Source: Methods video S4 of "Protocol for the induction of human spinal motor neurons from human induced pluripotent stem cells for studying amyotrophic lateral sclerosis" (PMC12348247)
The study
The authors describe how to make spinal lower motor neurons from human iPSCs, using a small-molecule pretreatment and then a Sendai virus carrying the transcription factors Lhx3, Ngn2 and Isl1, and how to follow the cells by live imaging.

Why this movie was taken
It is the GFP time-lapse example for neurite analysis; a phase-contrast video (S3) is also supplied for this analysis. For this assay the virus also carries EGFP, so transduced cells are fluorescent (shown in grey). Cells are seeded at 1 million per well in 12-well plates and imaged in a BioStation CT with a 10x objective. The protocol images six points per well every 12 h, within culture days 11-21; medium is changed every 2-3 days. There is a single panel, with no printed clock or scale bar in the frames shown. The video is not labelled with its cell line: the paper uses 201B7 (healthy control) and A3411 (TARDBP M337V, ALS model). The exact start and end times are not given.

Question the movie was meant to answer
What do the GFP-positive cells and their neurites do over days in culture?

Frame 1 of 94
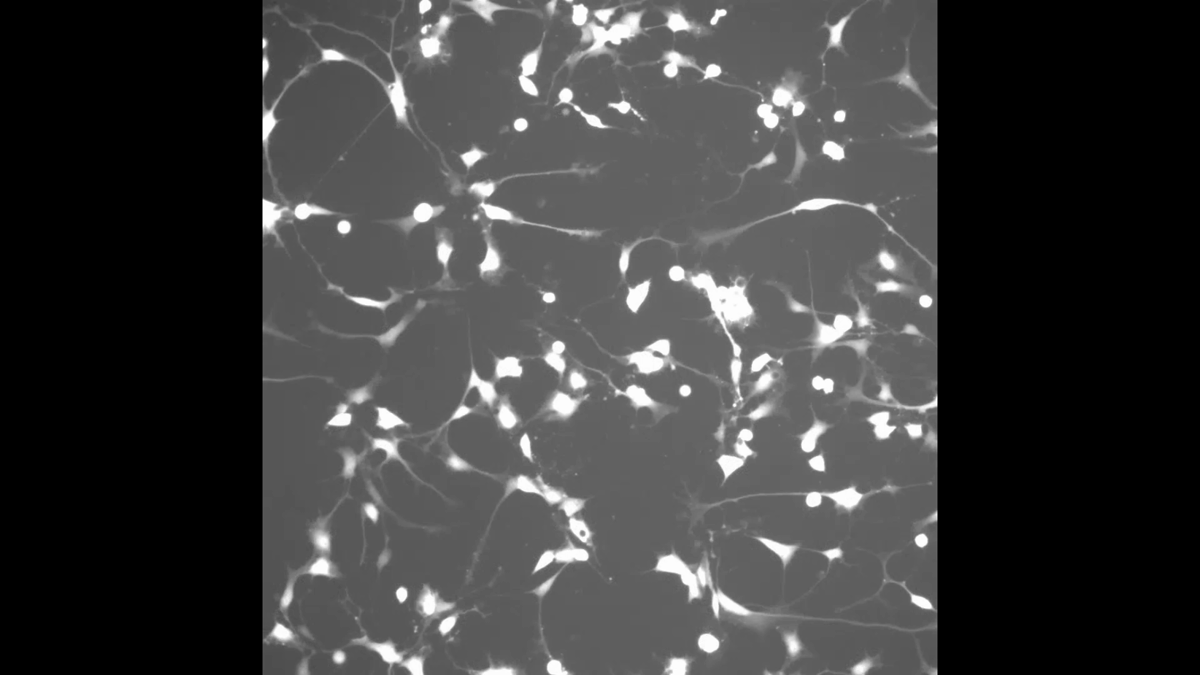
These are human iPSC-derived cells being driven toward a spinal motor neuron fate by a Sendai virus carrying Lhx3, Ngn2 and Isl1. From other work, Ngn2 pushes cells out of the cycle and into neurogenesis, while Isl1 and Lhx3 act in a complex that selects motor neuron genes [PMC5394944]. The virus replicates as RNA in the cytoplasm, so its EGFP fills soma and neurites; it reports transduction and viral expression, not motor neuron identity, and untransduced or weakly expressing cells stay unseen. Neurites extend as growth cones pull on the substrate and microtubules fill in behind, and the movie asks whether these arbors grow, persist or degenerate, the comparison that matters for TDP-43 mutant cells.

The culture is already partly neuronal but immature. Many labelled cells are bipolar or multipolar with tapering processes, some several soma lengths long and reaching neighbours, yet the labelled network is sparse. It is also only part of the culture: the matched phase-contrast video of this field shows loose clumps of EGFP-dark cells, and strong EGFP covers only about a quarter of the cell-covered area. Processes that seem to meet at an empty hub in the upper left really meet at such a clump. Some processes end in broad, splayed tips, probably growth cones, and a few thin ones look beaded, which could mean varicosities or early breakdown. Other cells are dimmer and flatter, perhaps less committed. Bright, round cells without neurites are scattered singly and in clumps; they are probably poorly attached or dying, though one frame cannot settle that.

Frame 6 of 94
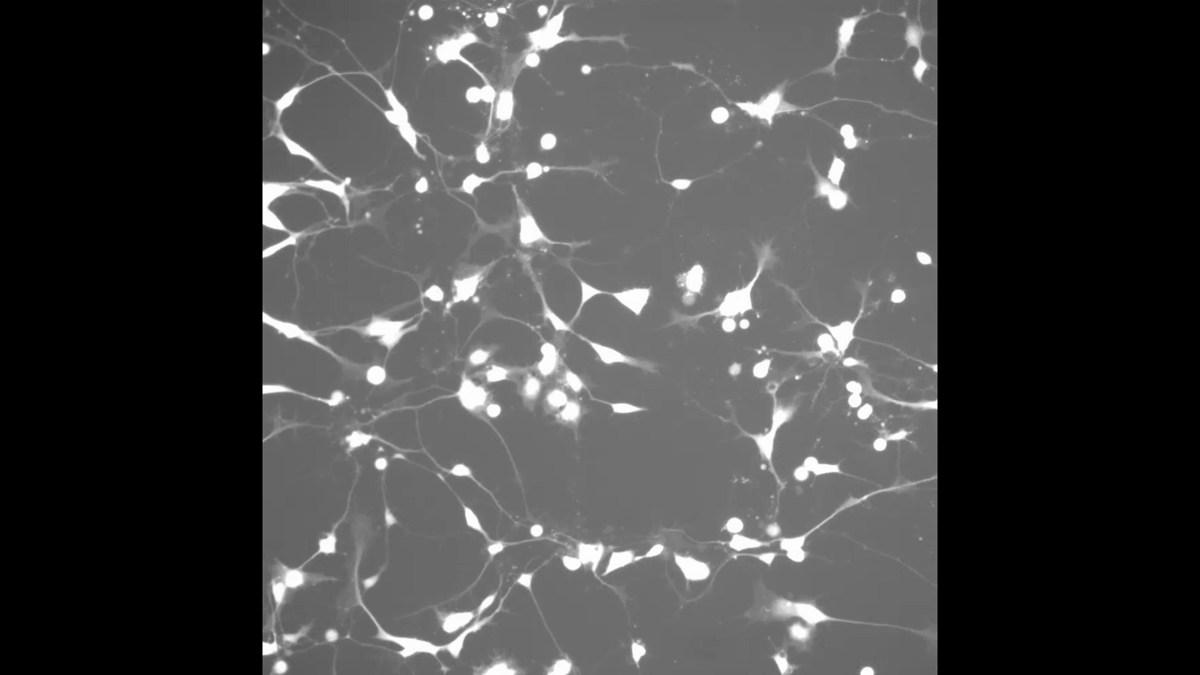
The neurons are reorganising from scattered short-process cells into a thinner-wired, more connected network. The neuron with the long arching process in the upper left stays recognisable, but most of the other labelled somata cannot be matched, so cells have migrated, detached or died between samplings, probably about 12 h apart. In the matched phase-contrast video the cell-covered area has not shrunk, so movement probably explains more of this than wholesale loss. Many neurites are now finer and longer, consistent with growth-cone advance and microtubule consolidation. In the lower half, somata line up in a chain joined by processes; phase contrast shows that they are the labelled members of a long ridge of clumped, mostly EGFP-dark cells, so cell-cell adhesion along a shared tract probably gathered them.

The large bright clump right of centre has been remodelled: a labelled cell with splayed processes now sits on a cell clump at about its site, beside a small blebbed body. EGFP-positive specks lie among the cells, suggesting some death and fragmentation alongside outgrowth. Fewer dim, flat cells remain, so some may simply have had low EGFP rather than been less committed; the brighter background prevents reading this as increased expression.

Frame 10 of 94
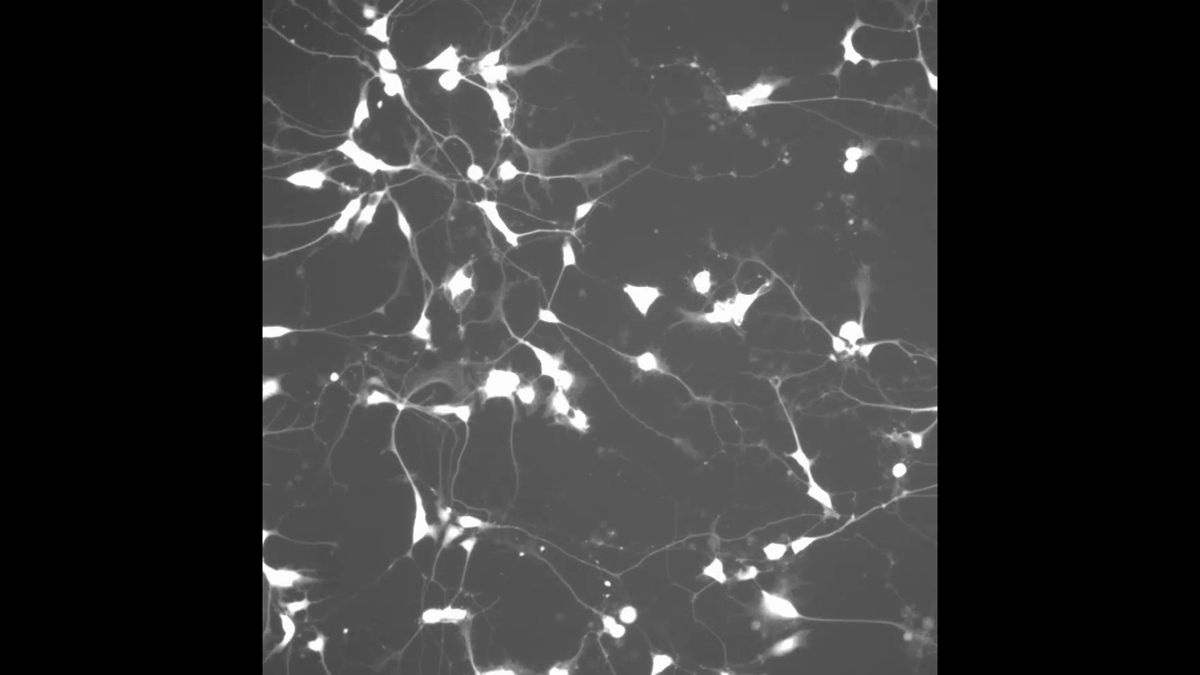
The network is consolidating in some places and breaking down in others. In the upper left, elongated somata now sit around a hub where neurites converge, probably because somata translocate along shared, tensioned processes while growth cones add new branches. Fine neurites also cross much of the lower half. The labelled chain there has parted, with thin processes spanning the gap; in phase contrast its ridge has condensed into separate clumps still joined by a neurite tract, so its middle somata need not have died.

Some neurons are losing arbors. The large neuron in the upper right keeps its rightward processes, but its opposite neurite is now a row of beads, suggesting axon-like degeneration with cytoskeletal breakdown. The small neuron below it has lost its soma from that site, leaving a thin, beaded strand. The triangular cell near the centre has lost its link to its neighbour and has no clear neurites.

Far fewer EGFP-positive round cells remain, supporting poor attachment or death; a medium change could have washed them away and also lowered the background. EGFP-dark round cells stay abundant in the clumps, so the thinning concerns the loose labelled cells rather than the whole culture.

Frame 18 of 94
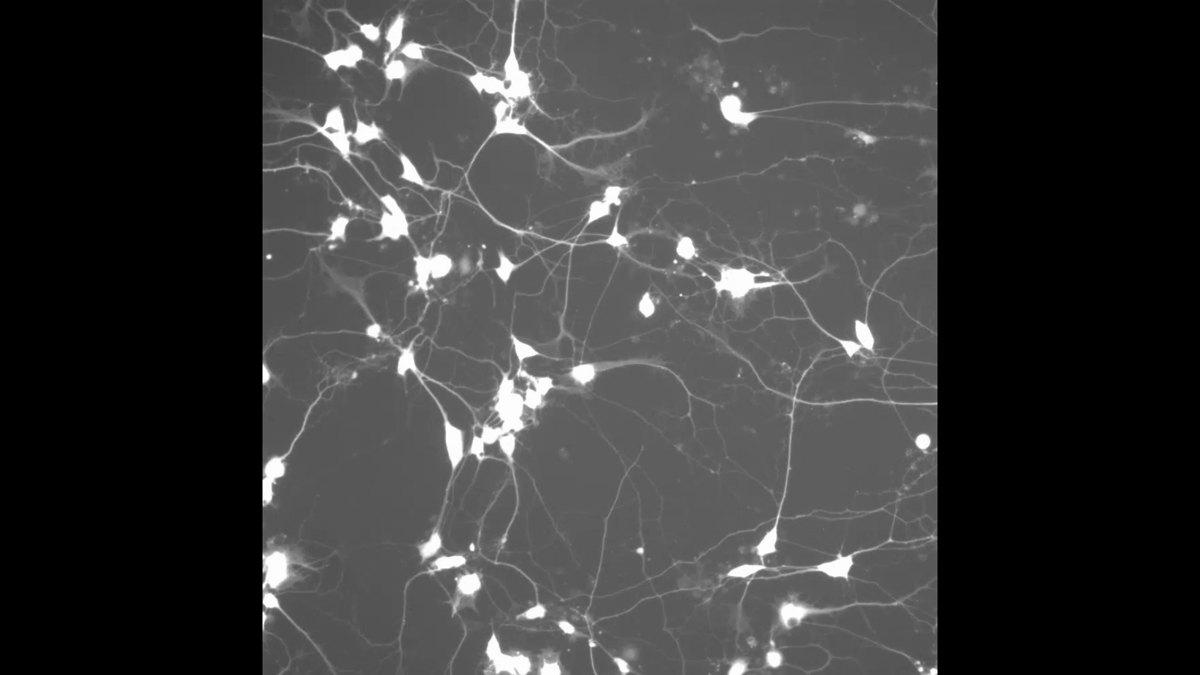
Neurite outgrowth now outpaces visible loss, while somata pull into tighter groups. Over probably about a day (two samplings), the loose cells below centre gathered into one compact cluster with short processes between somata and neurites radiating outward. Cell-cell adhesion and tension along shared neurites probably drive this, as clustering is common in cultured neurons; proliferation is less likely but cannot be excluded. Long, branching neurites now cross the gaps on the right and lower right, consistent with growth-cone advance and collateral branching, though contact alone does not show synapses.

The upper-right neuron has lost its beaded neurite but keeps its rightward processes, so degeneration stayed local to one arbor even as its soma rounded. The triangular cell near the centre has shrunk to a small rounded body without visible neurites, probably dying. The upper-left hub that earlier seemed to be consolidating was also transient: its somata have regrouped, and a smooth neurite arc now sweeps around an open space.

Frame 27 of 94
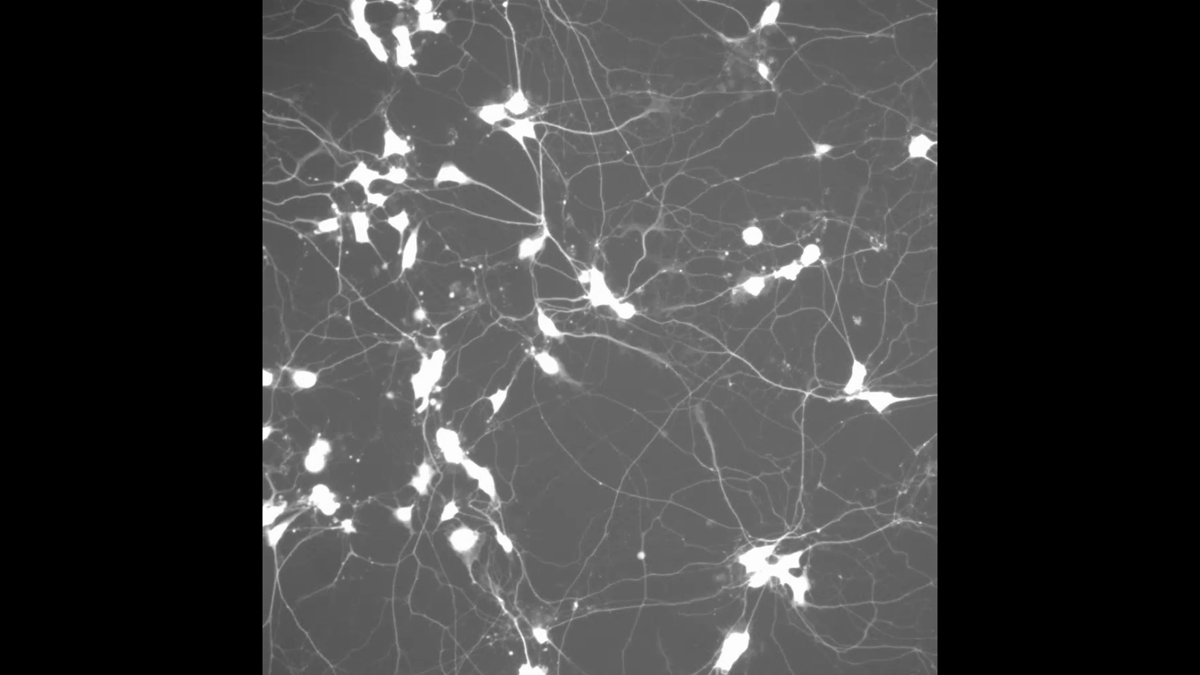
The network is becoming denser and coming under tension, while its somata keep moving. Over probably about a day, thin neurites have crossed much of the right half, where labelled neurite length rises by roughly 60%, and long parallel ones have descended from the upper edge, consistent with continued axon elongation and branching. The smooth upper-left arc has given way to straight neurites meeting at a taut Y-shaped junction. In phase contrast a small clump of EGFP-dark cells sits at that junction, so the neurites probably adhere to, and pull on, cells this movie does not show.

The compact cluster below centre was not stable: its cells first strung out along neurites, then separated into smaller groups. Meanwhile, lower-right somata gathered in two steps into a tight cluster with radiating neurites; phase contrast shows a larger, mostly EGFP-dark aggregate already there, so they were drawn together as it rounded up. Stationary debris shows that the cells moved, so traction and soma translocation probably drive both, though division or loss could contribute.

The rounded former triangular cell first persisted with a bleb, then disappeared from phase contrast too, supporting death and detachment. Specks left of centre, where somata stood, suggest further local loss, but surviving neurites still extend.

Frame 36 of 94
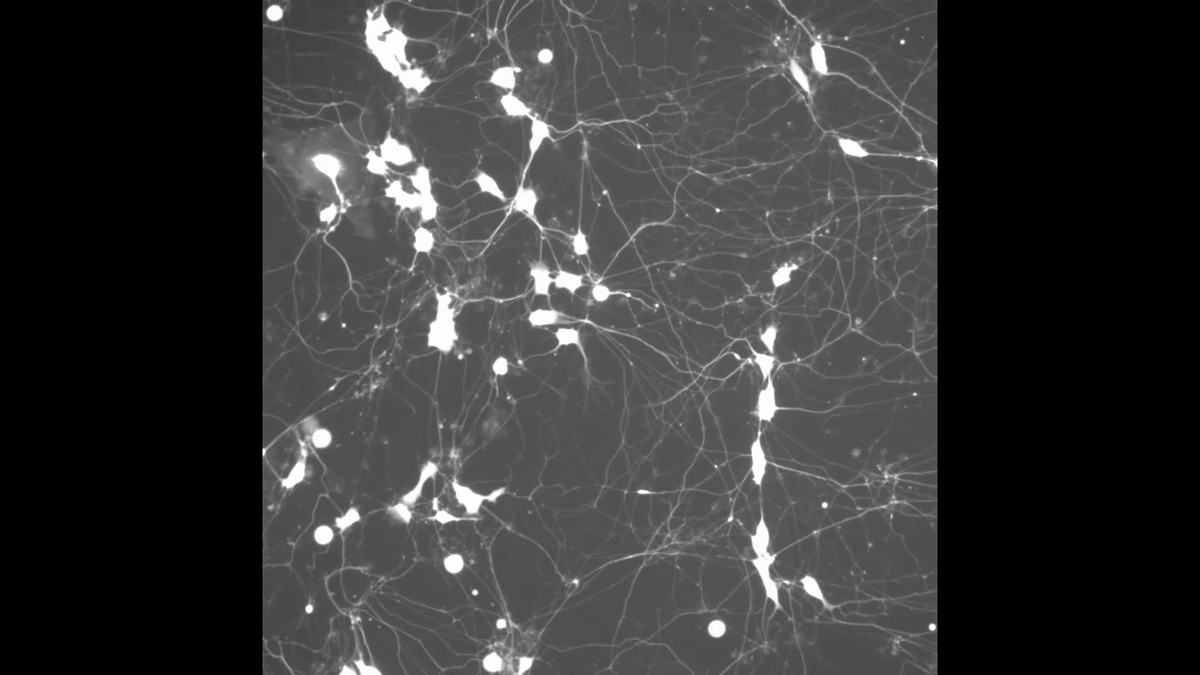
Somata are now travelling along shared neurite bundles, so the clusters prove to be temporary. Over probably about a day, the lower-right cluster strung out into a chain: spindle-shaped cells first appeared between it and the neurons above, then lined up end to end along what had been a neurite tract. Phase contrast shows the whole aggregate loosening, with elongated labelled and EGFP-dark cells along the tract, so translocation along a tensioned bundle explains the chain better than death of neighbours. Near the centre, somata reached the Y-shaped junction as its neurites ran together, and the column below it then broke into smaller groups.

Fine neurites have become denser on the right, so outgrowth and branching probably continue, although the darker background also makes them easier to see. Degeneration at lower left is selective: one thick neurite toward the lower edge became a row of beads and then disappeared, while a parallel one survived and phase contrast still shows a cellular cable joining the clumps. Labelled somata nearby dwindled. More smooth, round cells without neurites are now scattered about as the background drops, as after a medium change, so they were probably shaken loose rather than all dying in place.

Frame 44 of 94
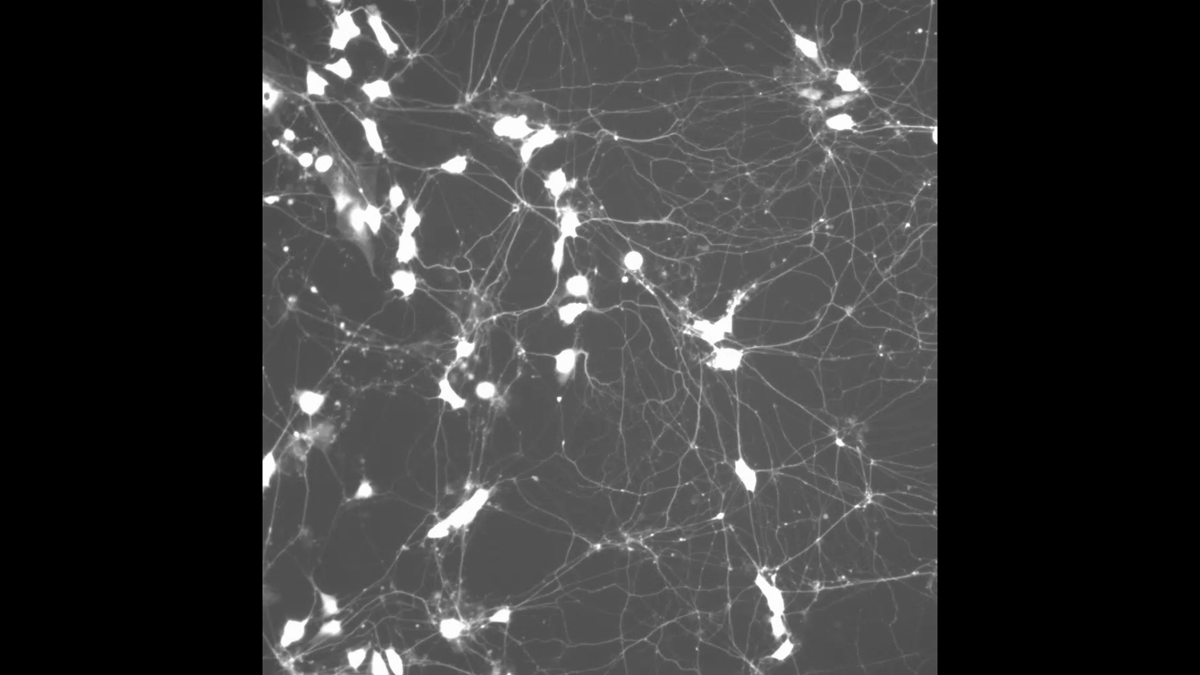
The neurons keep regrouping along a neurite scaffold that outlasts any one arrangement of somata, and that scaffold has stopped expanding. Over probably about a day, labelled neurite length in the right half peaked at the first sampling, about four times its value at the start of the movie, then slipped slightly. The right-hand chain broke up: its upper cells came together, then packed into a compact cluster with radiating neurites, leaving a lone spindle-shaped cell and a rod-like lower group. In the upper left the opposite happened, as crowded somata spread into separate cells. Near the centre, labelled somata left the Y-shaped junction while its neurites stayed convergent; phase contrast shows a few EGFP-dark cells still sitting there, so those cells probably hold it. Shifting balances of adhesion, tension and translocation could explain both gathering and dispersal, though some loss is likely.

The round central cell still lacks a healthy arbor; its process broke into beads, consistent with neurite degeneration. Most other isolated round cells vanished by the first sampling, supporting weak attachment. On the left, a broad, flat EGFP-positive cell gave way to a narrower one with a tapered tail, possibly the same cell retracting, which suggests some transduced cells are non-neuronal.

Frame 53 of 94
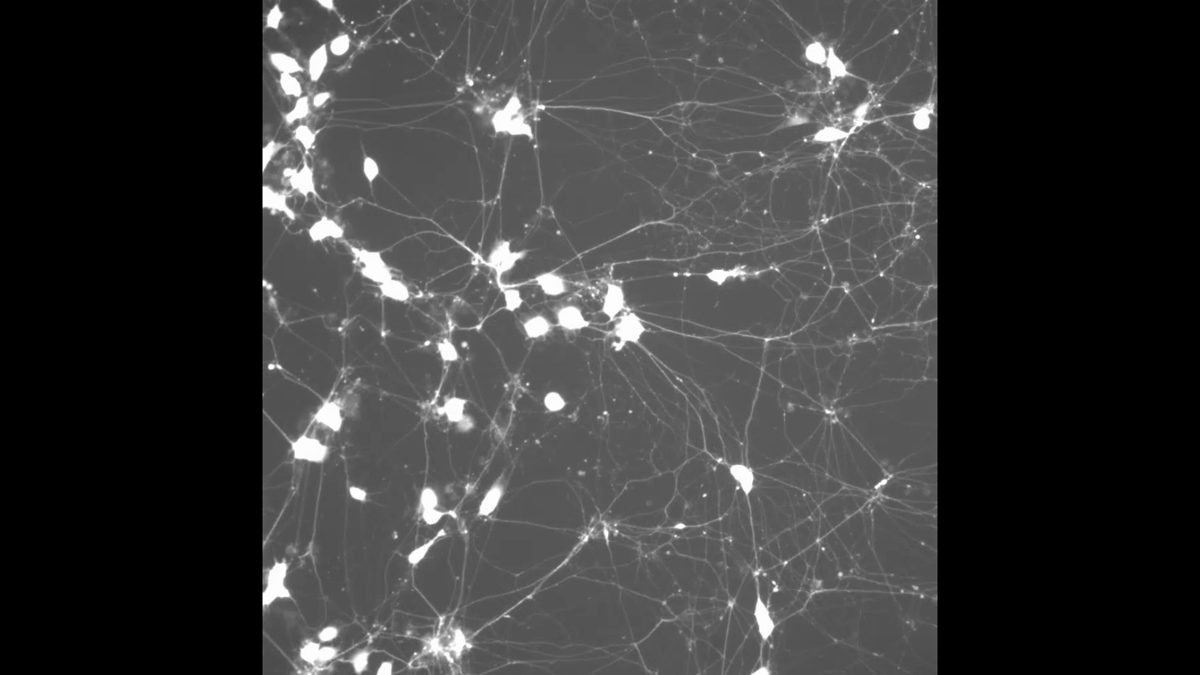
The neurons are reeling themselves toward one another along their own neurites, so tension now reshapes the scaffold as well as the somata. Over probably about a day, the compact cluster right of centre loosened into a short chain, then shifted inward to join the central column. Its neurites trail back to the lone soma at lower right, which barely moved, as expected if somata translocate while distal contacts hold; phase contrast suggests that this bright spot is two abutting cells. A beaded-ended spindle cell was probably left behind, with a short rod of EGFP-dark cells attached to it. At far lower right, the rod-like group strung out along its tract toward the lower edge.

The Y-shaped junction moved with the central somata while staying convergent. In phase contrast its small clump of EGFP-dark cells grows into a compact group against the central aggregate, so the neurites probably converge on a mobile cellular anchor that carries them along.

Beneath the centre, fine branches thinned or merged into bundles, and labelled neurite length on the right drifts down, so net outgrowth is not evident. One neuron probably rounded and lost its neurite, suggesting retraction or early death.

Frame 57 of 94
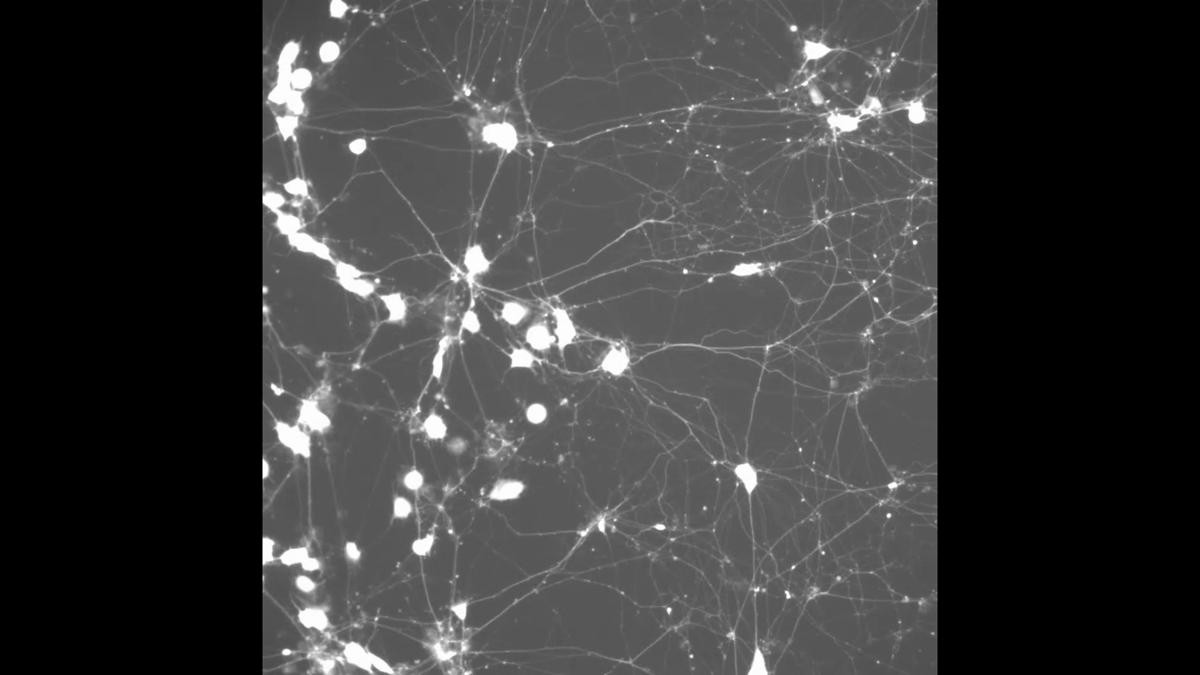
Cell aggregates now rearrange without collapsing the neurite scaffold. Over one sampling, probably about 12 h, the central somata and their Y-shaped junction shifted together toward the left-hand chain, and the junction became a star of straight, taut neurites. In phase contrast the star centres on the edge of a large, mostly EGFP-dark aggregate, formed as the junction's cell group merged with the one below it. Merging aggregates probably pulled the neurites straight, so the anchor is mobile and cellular. The central group's rightmost soma lagged but kept its connections to the nearly stationary lower-right neurons. Below them, the spindle-shaped soma has probably slid along its tract toward the lower edge, its straight neurite lengthening behind it. On the left, somata packed end to end into a longer chain, so adhesion and traction probably act together.

Some cells are losing their arbors. The lone bipolar cell at upper left rounded up without clear processes, and a joined pair below left gave way to separate, round bodies. The long neurite path toward the upper-right cluster now carries rows of beads, either varicosities or early degeneration. The smooth round cell below centre persists without neurites, so rounding does not always bring prompt detachment.

